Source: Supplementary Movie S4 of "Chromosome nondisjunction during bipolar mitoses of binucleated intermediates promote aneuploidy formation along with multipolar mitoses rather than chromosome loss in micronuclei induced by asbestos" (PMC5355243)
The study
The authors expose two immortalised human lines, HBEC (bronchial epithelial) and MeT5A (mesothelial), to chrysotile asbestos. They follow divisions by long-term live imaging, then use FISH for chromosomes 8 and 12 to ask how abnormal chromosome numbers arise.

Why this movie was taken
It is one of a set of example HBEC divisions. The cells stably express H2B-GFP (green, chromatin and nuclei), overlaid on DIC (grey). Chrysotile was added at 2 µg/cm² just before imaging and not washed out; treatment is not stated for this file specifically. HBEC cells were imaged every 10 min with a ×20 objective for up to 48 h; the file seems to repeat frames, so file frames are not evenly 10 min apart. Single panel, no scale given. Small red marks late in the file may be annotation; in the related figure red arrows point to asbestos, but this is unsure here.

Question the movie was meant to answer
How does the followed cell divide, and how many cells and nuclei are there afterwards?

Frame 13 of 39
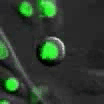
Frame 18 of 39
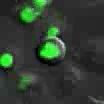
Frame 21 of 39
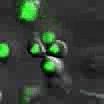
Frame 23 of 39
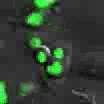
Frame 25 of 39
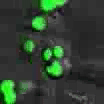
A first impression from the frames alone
The division may be nearly bipolar with one split pole, and the pair that rejoins is the pair expected to share the fewest chromosomes. Frames: from frame 13 to 18 the chromatin keeps a broad, flat side facing where the large lower product later forms, and its narrower side faces the future left and right products. The lower product then holds about 44-51% of the three products' H2B-GFP signal, and left and right together hold about the rest. Established: in a simple tripolar spindle each bioriented chromosome gives one chromatid to each of two poles, so no pole can receive more than half. A pole near one half means almost no chromosomes lay between the other two poles; 44% would leave about 12% there. Inference: the plate was V-shaped or almost flat, with one strong pole below and a split pole above. The left-right furrow would then have had little chromosome-associated central spindle behind it and would rest mainly on astral signals, which could explain why it is the one that seems to fail. Rejoining would restore a nearly equal two-way split of total chromatin, although the two nuclei of the pair could each be unbalanced. This joins the unequal shares and the selective failure in one testable rule. The signal is partly saturated and compressed, and this is a single division.

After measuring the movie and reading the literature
Half the DNA in one of three daughters
In one filmed cell that split three ways, one daughter took about half of the visible DNA signal and the other two rejoined, but the movie cannot show that the division was really two-way or why that pair rejoined.

What cannot be tested comes first. The proposal needs spindle poles, a central spindle marker, a membrane marker and many tripolar divisions. The files hold one incomplete tripolar division and one complete one, with clipped H2B-GFP in a single plane. The mechanism is untested.

A human bronchial cell with two nuclei rounds up and divides into three, and two products rejoin. The first reader proposed a nearly two-way division with one split pole, whose two halves rejoined because almost no chromosomes lay between them. The 39 frames are 16 distinct images, 10 min apart by the paper's own panel of this cell.

The unequal share is real. The lower product carries 0.45-0.52 of the three products' signal in 8 of 8 images (mean 0.49; 0.44-0.55 over all thresholds). The same kind of measurement gives equal halves just after bipolar divisions and about 0.27/0.36/0.37 in the other tripolar movie. It drifts in favour of the brighter nucleus as signals dim, so the first image, 0.45-0.48, is the safest.

The plate shape does not decide. The outline is a blunt triangle whose corner points between the future left and right products in 3 of 3 images before division, and whose sides face the three products. That suits an ordinary tripolar plate, in which poles face the hollows between arms. Against this, the brightest core lies sideways in two of these images, as the proposal would expect, and three separate arms are not resolved as they are in the other tripolar movie. Much of the core is clipped, the mass had turned before frame 13, and the last ten minutes before separation are unseen.

Reading arms from shares assumes that each chromosome sends one chromatid to each of two poles. In published multipolar divisions nondisjunction and near-random allotment are frequent, so one half may arise by chance. The other tripolar movie showed no rejoined pair in the frames viewed and its poorest arm would hold about a quarter of the chromosomes (inference). This agrees with the rule but barely tests it.

The paper reports this division as incomplete multipolar mitosis, without shares. Fusion of two of three daughters is described in another chrysotile study. No fibre was seen in the failing bridge, though compression could hide one.

My reading is an ordinary, uneven tripolar mitosis with one failed furrow of unknown cause (60%). Only the single-cell share is added to what is in print. The rule remains a hypothesis.

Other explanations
1. The first reader's rule: almost no chromosomes between the L and R poles, so a furrow without a chromosome-linked central spindle fails (about 22%). For: if every chromosome gave one chromatid to each of two poles, that arm would hold 1 - 2 x 0.49 = 2% (about -10 to +12% over 0.44-0.55; inference); the sideways bright core; the predicted pair rejoined (1 of 1); S5, with about 25% on its poorest arm just after division, had no rejoined pair in the frames viewed. Against: outline about as deep as wide with a corner on that arm; nondisjunction and near-random allotment are frequent in published multipolar mitoses, so shares do not read back into arms; in S5 the daughter with 7 of 16 counted FISH signals did not go with a rejoined pair (two chromosomes only). Untested here: tubulin, centrosomes, central spindle, membrane.
2. A chrysotile fibre or other obstacle in the L-R bridge (about 10%). For: fibres are marked across a bridge in Figure 1A-b. Against: none seen, and no arrow in panel d; compression would hide a thin one.
3. Measurement error or overlap beside the lower nucleus makes the share look like one half (about 6%). For: a left lobe on the lower nucleus from frame 25, dimming bias in S5 and S6, one focal plane. Against: 0.45-0.48 at frame 21 and equal halves in early bipolar controls.
4. Wrong pair, the neighbour counted as a product (under 2%). It arrives from above at 60-70 min, leaves left at 90 min, and lies outside the authors' outline.

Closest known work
Nearest opened: PMC4891019 (passages): chrysotile-treated RPE-1; one multipolar telophase gave 3 cells of which 2 fused, leaving 2 daughters (then failure), and another gave 3 cells that fused to 2. Same outcome and agent; no shares and no link to which pair fuses in the passages read. What is left as new is only the single-cell share of about one half and the untested rule.
PMC2289843 (passages): DNA distribution highly variable in multipolar mitosis, metaphase plates switch polarity, nondisjunction and near-random allotment, 2-1-1 commonest. Same unequal shares; argues against reading arms from shares.
PMC5355243, the source paper (passages, figures, supplement): the same division, without shares.
PMC6721694 (passages): multipolar divisions, cytokinesis failure and fusion after heat stress; more distant.
PMC4557309 (not opened, abstract opening only): the central spindle works with astral microtubules to position the furrow; background.
A 2010 paper on trisomies from multipolar mitosis with incomplete cytokinesis is recalled from memory and could not be found or opened; work on furrows between poles lacking chromosomes is also only recalled (a check did not find it). Neither is used as evidence, and either could reduce the novelty.

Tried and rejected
Plate shape was measured on colour differences and on raw green because the bright DIC rim biases the subtraction; the cuts disagree, near-equal axes at looser cuts and sideways elongation at stricter ones, so shape is not used as a refutation. The clipped core alone was rejected as evidence because of saturation. Axis ratio as a test of flatness was downgraded because the real Y plate of S5 overlaps (1.2-1.6). The L versus R share was rejected as unstable. S5 shares at the highest threshold from frame 18 on were rejected because dim nuclei fall below it. Absolute totals were rejected: the three-product sum runs from 22,582 to 46,458 at one threshold. The neighbour as a fourth product was rejected from the tracks and the authors' outlines. The forward model is a simple edge-on plate and does not exclude a tilted one.

